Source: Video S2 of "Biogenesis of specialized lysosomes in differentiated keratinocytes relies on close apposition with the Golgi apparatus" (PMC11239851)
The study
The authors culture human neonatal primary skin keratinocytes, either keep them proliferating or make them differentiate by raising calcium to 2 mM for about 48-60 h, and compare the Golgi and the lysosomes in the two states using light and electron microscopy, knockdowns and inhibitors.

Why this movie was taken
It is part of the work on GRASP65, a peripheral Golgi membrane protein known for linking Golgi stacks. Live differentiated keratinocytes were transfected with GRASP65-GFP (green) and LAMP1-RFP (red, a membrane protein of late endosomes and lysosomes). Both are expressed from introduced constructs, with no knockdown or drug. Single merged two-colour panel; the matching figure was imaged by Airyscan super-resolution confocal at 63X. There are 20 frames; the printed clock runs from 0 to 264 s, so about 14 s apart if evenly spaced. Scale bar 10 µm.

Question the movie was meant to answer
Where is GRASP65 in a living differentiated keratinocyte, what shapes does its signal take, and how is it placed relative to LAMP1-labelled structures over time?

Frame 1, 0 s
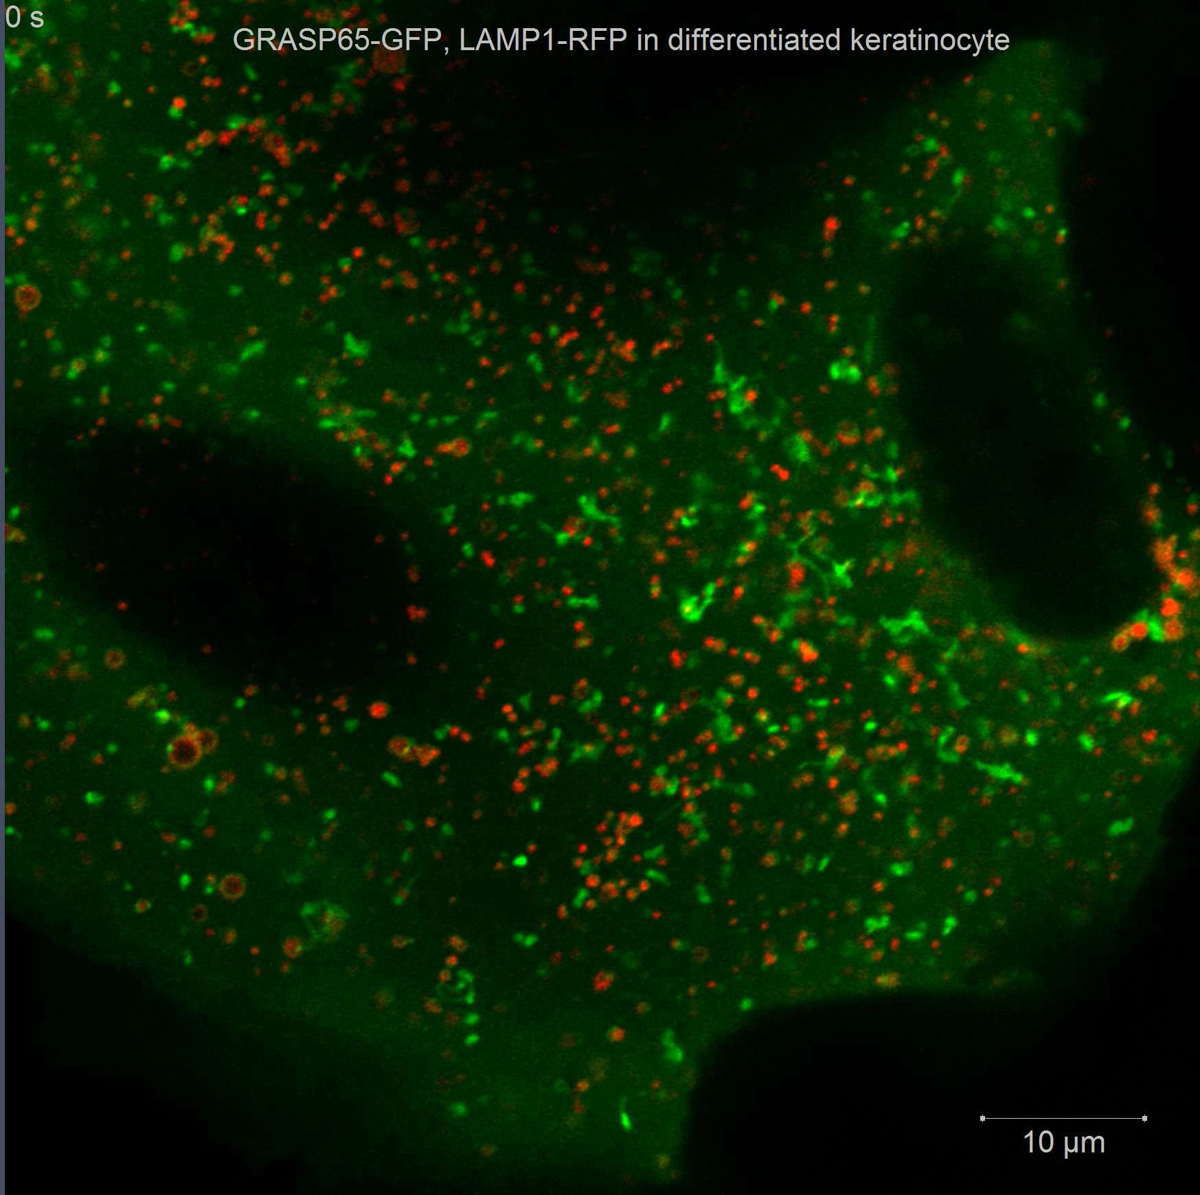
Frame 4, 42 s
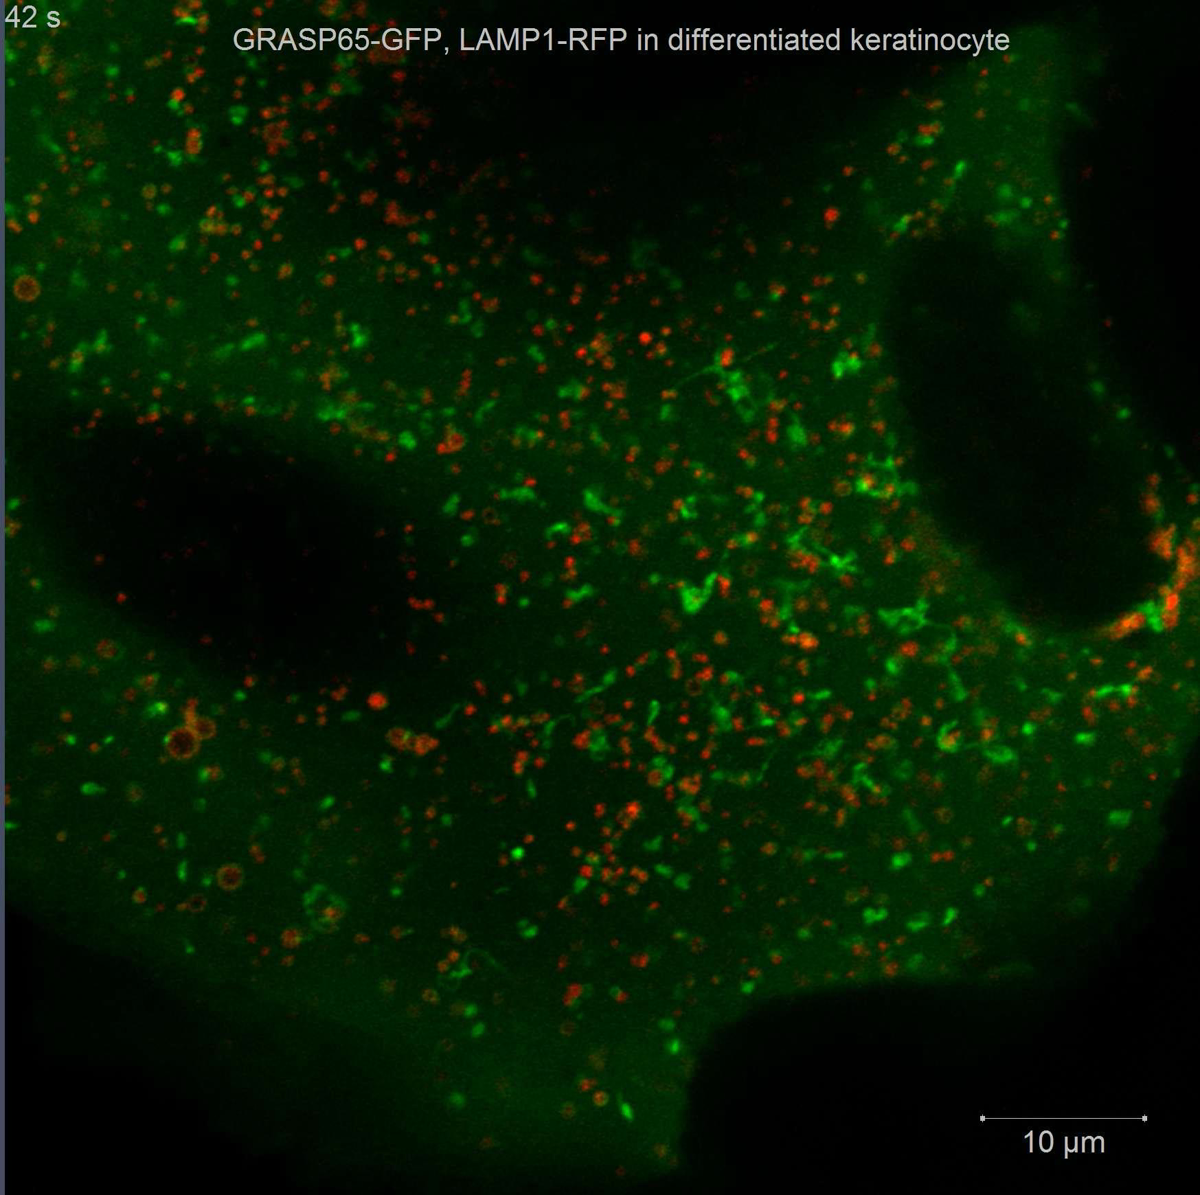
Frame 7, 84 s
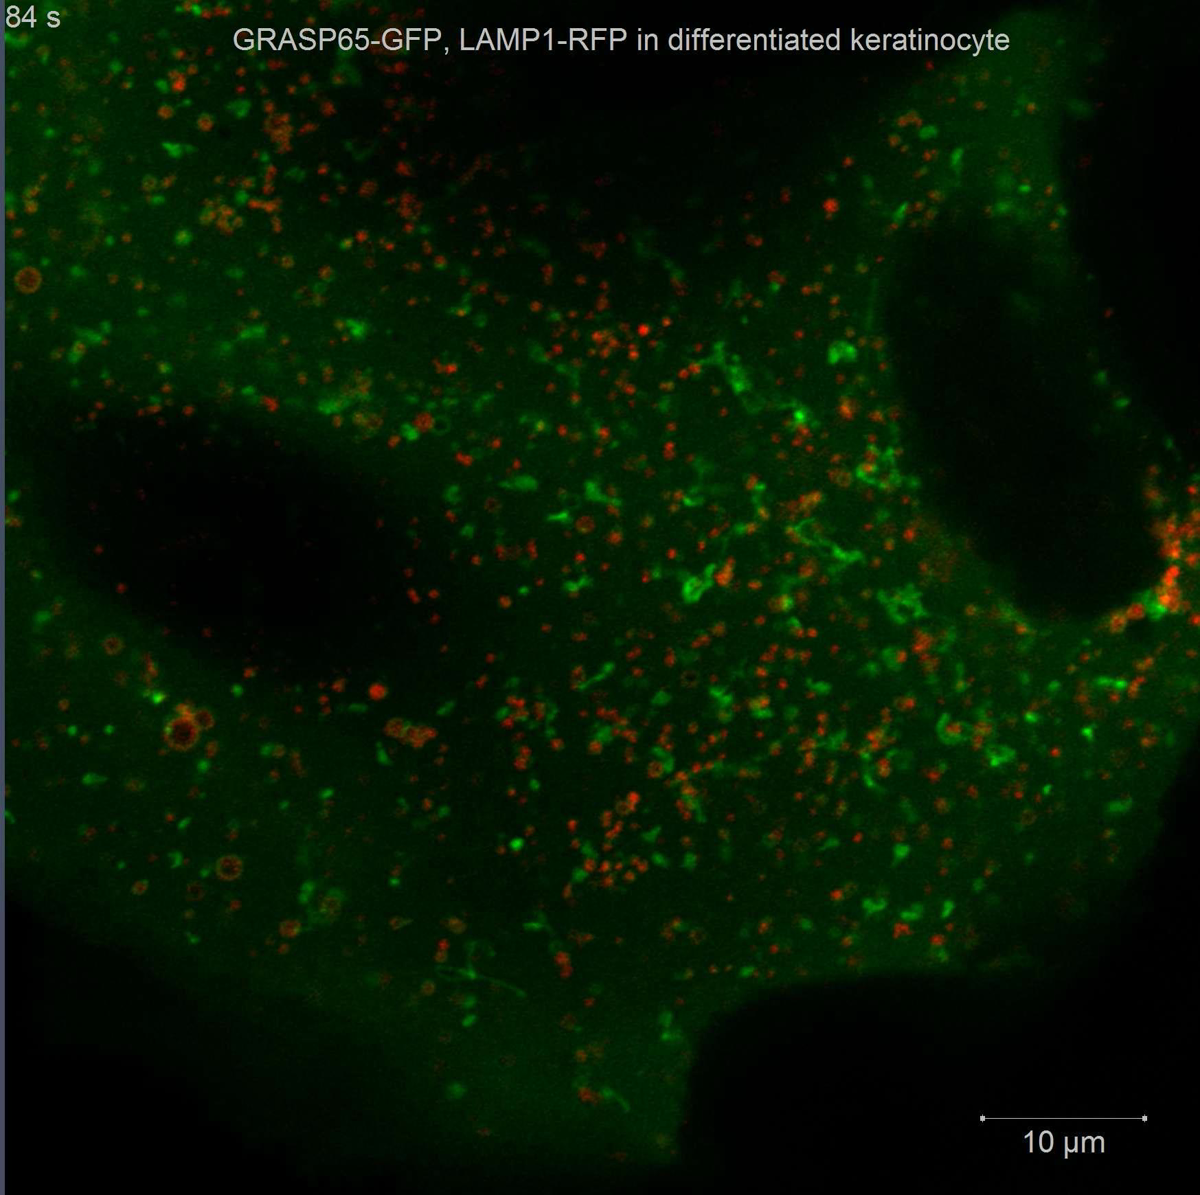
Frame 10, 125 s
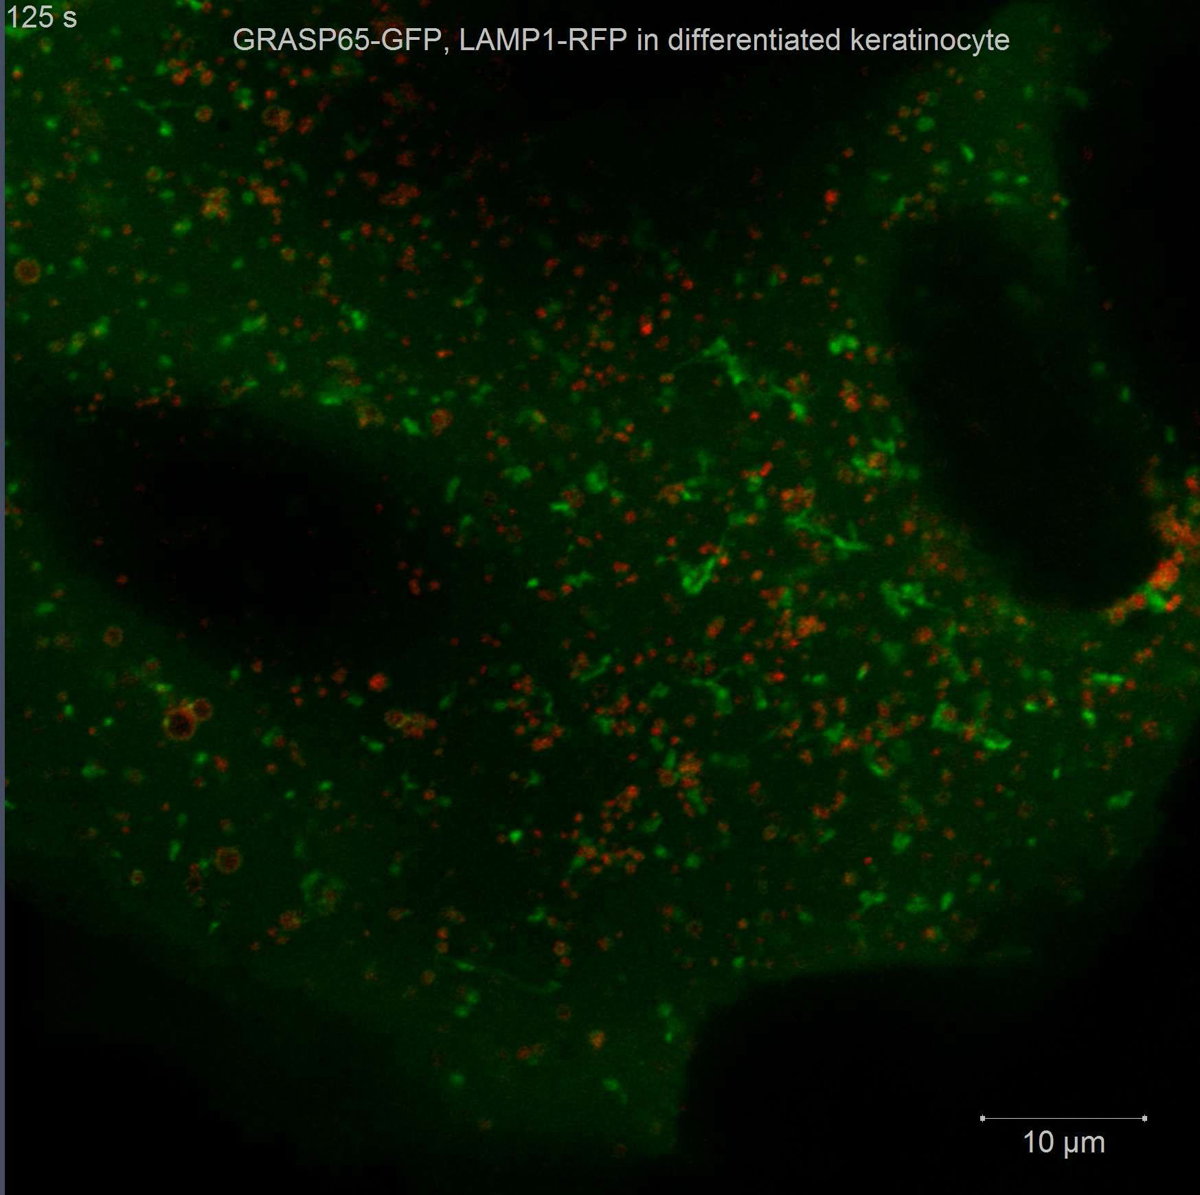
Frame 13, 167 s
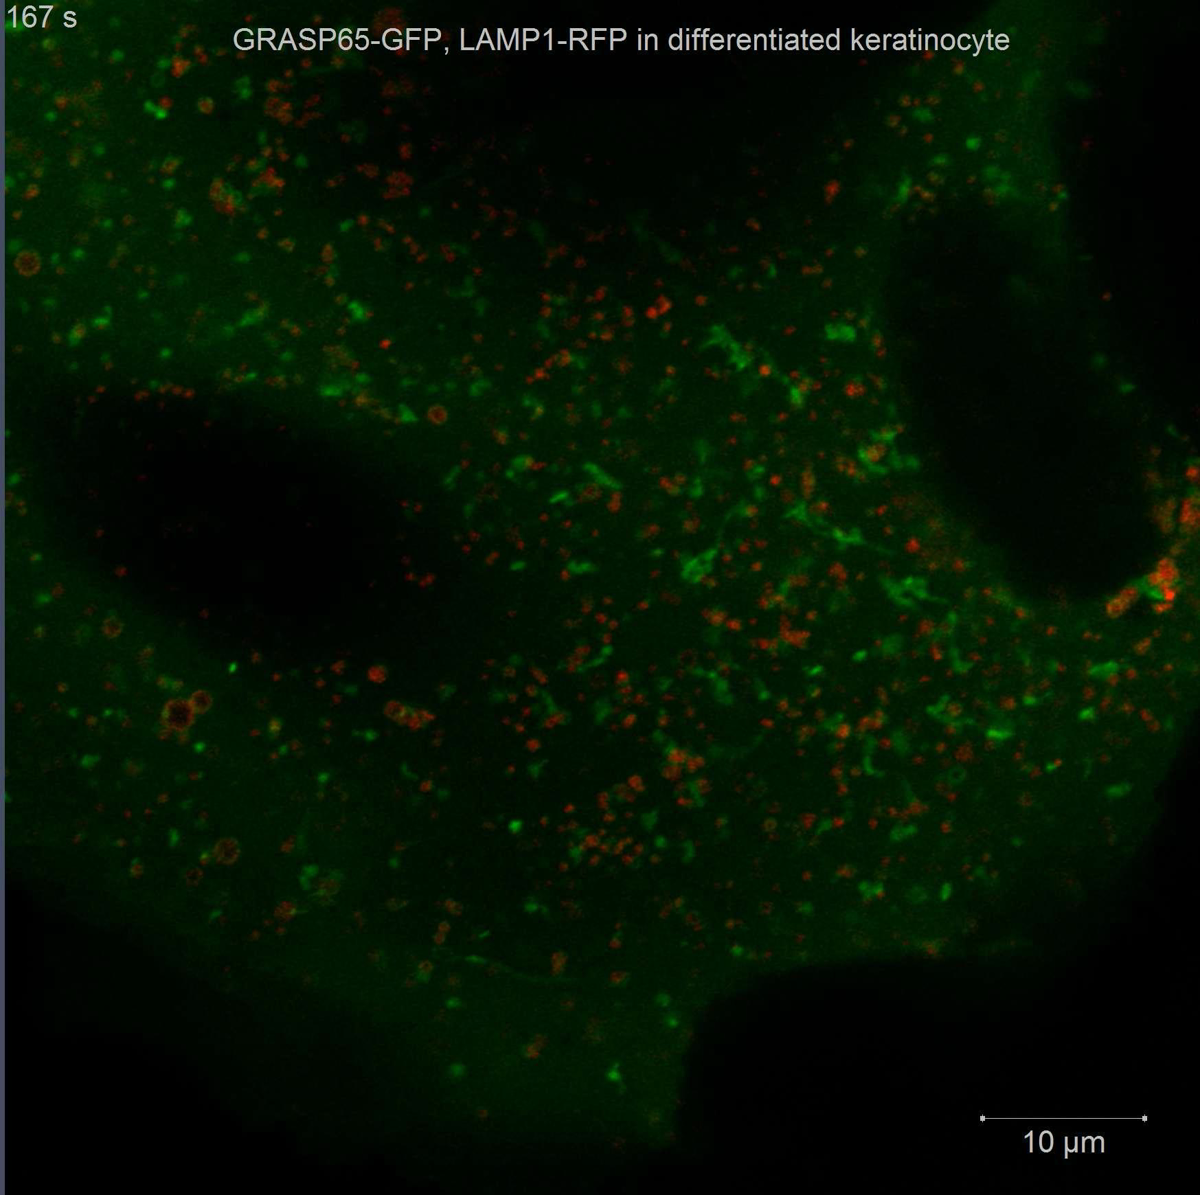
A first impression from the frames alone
A GRASP65 hook closes around and keeps a LAMP1 body while small lysosomes nearby reshuffle. Seen: the hook bends around a LAMP1 body at 0 s, closes further by 42 s, becomes angular by 125 s and still holds LAMP1 signal at 264 s. Small lysosomes around it change neighbours within tens of seconds. Established: GRASP proteins act in membrane tethering, and they have been linked to autophagic and unconventional secretory membranes. Inference: a Golgi element wrapping a lysosome could be a contact site for delivery or retrieval. It could also be a passive cage, or one lysosome replacing another between frames. It is one of very few sites that differ from the near-random overlap across the field.

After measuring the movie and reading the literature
A Golgi hook cradles a lysosome for minutes
In one differentiated skin cell, a lysosome moves into a bent piece of Golgi and lysosome signal stays in or beside it for over three minutes, but it is not proven to be the same lysosome throughout, and lysosomes next to Golgi were not clearly held longer than others.

Two limits come first. This is one site in one cell, and the tests that would settle it (lysosome identity, depth, loss of GRASP65) cannot be run on a single-plane movie with 14 s gaps. The one population test that could be run did not significantly favour holding.

Differentiated keratinocytes scatter their Golgi into small stacks among many lysosomes. The first reader picked a hook-shaped GRASP65 piece that seemed to close around a LAMP1 body and keep it. The field drifts about 3.5 µm, so the site was followed after registration and correction for fading. A LAMP1 body lies outside the mouth at 0 s and is inside by 42 s; the measured gap falls from 0.87 to 0.08 µm, though the first value is probably inflated because part of the dim lower arm fell below threshold. It looks more like a lysosome entering than a hook closing, although the lower arm also fills in. The hook becomes angular by about 125 s. LAMP1 signal stays in or beside it in 20 of 20 frames, but gaps of 0.4-0.6 µm appear in 4 of the last 17. A tracker given shuffled frames also stays on site in 48% of runs, so replacement by another lysosome is open.

Does bright GRASP65 hold lysosomes? With the hook excluded, bodies bordered by it lasted ten frames in 15 of 38 cases against 78 of 273, p=0.19. Other settings gave p=0.07, 0.08 and 0.60, and S3 and S4 gave no significant effect. Some results lean towards holding: a mid-brightness subset (7/10 vs 28/96), better linking of some bordered spots, and a second well-covered body tracked for 20 frames but not checked by eye. A very strong early result came from the caption and was discarded. A modest effect is not excluded. Hook and body moved together only weakly, and another looped piece kept no lysosome.

The favoured account is a bent Golgi mini-stack beside which a lysosome became loosely confined. The paper already reports Golgi stacks against lysosomes, GRASP65 around lysosomes in what appears to be this movie, and loss of closeness after knockdown. Hook-like pieces in its supplement are GRASP55-positive Golgi, unlike the rings. In what was read and searched, contact durations were not found. What is added is one timed example; tethering, delivery and retrieval are untested.

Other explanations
The rivals overlap, so the figures do not sum to one.
1. Functional tether or delivery/retrieval contact (about 15%). For: the paper's GRASP65 knockdown widens lysosome-Golgi distance and immunogold finds GRASP65 on lysosomes. Against here: weak co-movement, gaps up to about 0.6 µm, no significant population retention; no cargo reporter.
2. Replacement by successive lysosomes (about 25%). For: 14 s sampling, 48% success on shuffled frames, a second body from frame 13. Against: similar size and brightness, small steps.
3. Overlap of objects at different depths (about 20%). For: dense field, single plane, Airyscan Z about 350 nm. Against: the LAMP1 signal stays at the hook for about 220 s while most neighbours' tracks break.
4. Drift, fading or crosstalk artefact (under 5%). Registration and scaling keep the event; the green ring does not copy the filled red body, and red-green pixel correlation is 0.30.
5. Passive cage by any bent membrane (compatible with the favoured reading; cannot be told from weak tethering here). A looped GRASP65 piece at about (690,605) px encloses a spot early but has no steady LAMP1 body later, so shape alone is not enough (1 counter-example).

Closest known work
Nearest: PMC11239851 (source, opened): same movie, GRASP65 around lysosomes, and GRASP65-dependent Golgi-lysosome apposition. Left as new: one timed entry and about 220 s of occupancy at one hook, and a retention comparison without a significant effect.
PMC7202783 (opened at keyword passages): recycling endosomes associate with and separate from Golgi stacks. Same kind of dynamic association; different organelle, no hook.
PMC8387949 (keyword search only, a check: no match for contact, apposition, close proximity or GRASP): review of epidermal lamellar bodies.
PMC13261057 (abstract opening only): GRASP55, but not GRASP65, needed for lysosome function.
PMC6425001 (abstract opening only): keratinocyte differentiation promotes lysosome biogenesis.

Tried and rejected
First-frame test that included the hook: 5/13 vs 11/89 lasting 20 frames, p=0.03; with three start frames, a 10-frame window and the hook excluded it weakened to p=0.19.
Strong association in main and S4 (p<1e-7): rejected, because that run admitted the caption, which is static and bright in both channels. Without it: main p=0.07 at threshold 0.6; S4 19/66 vs 90/264, p=0.47, and 17/44 vs 92/286, p=0.39. S3 gave 13/29 vs 9/36, p=0.12, and 9/23 vs 13/42, p=0.59, with a small crowded subset leaning towards retention (9/19 vs 2/14, p=0.07). In S4 one shifted control leaned the other way (14/66 vs 95/264, p=0.03; 6/43 vs 103/287, p=0.005), which shows how far location alone moves these counts.
Simple blob linker: too many broken links for dwell; overall rho=0.01, p=0.80.
A check stopped on a code error; only its printed lines were used. The main-movie density strata in a check came out empty.

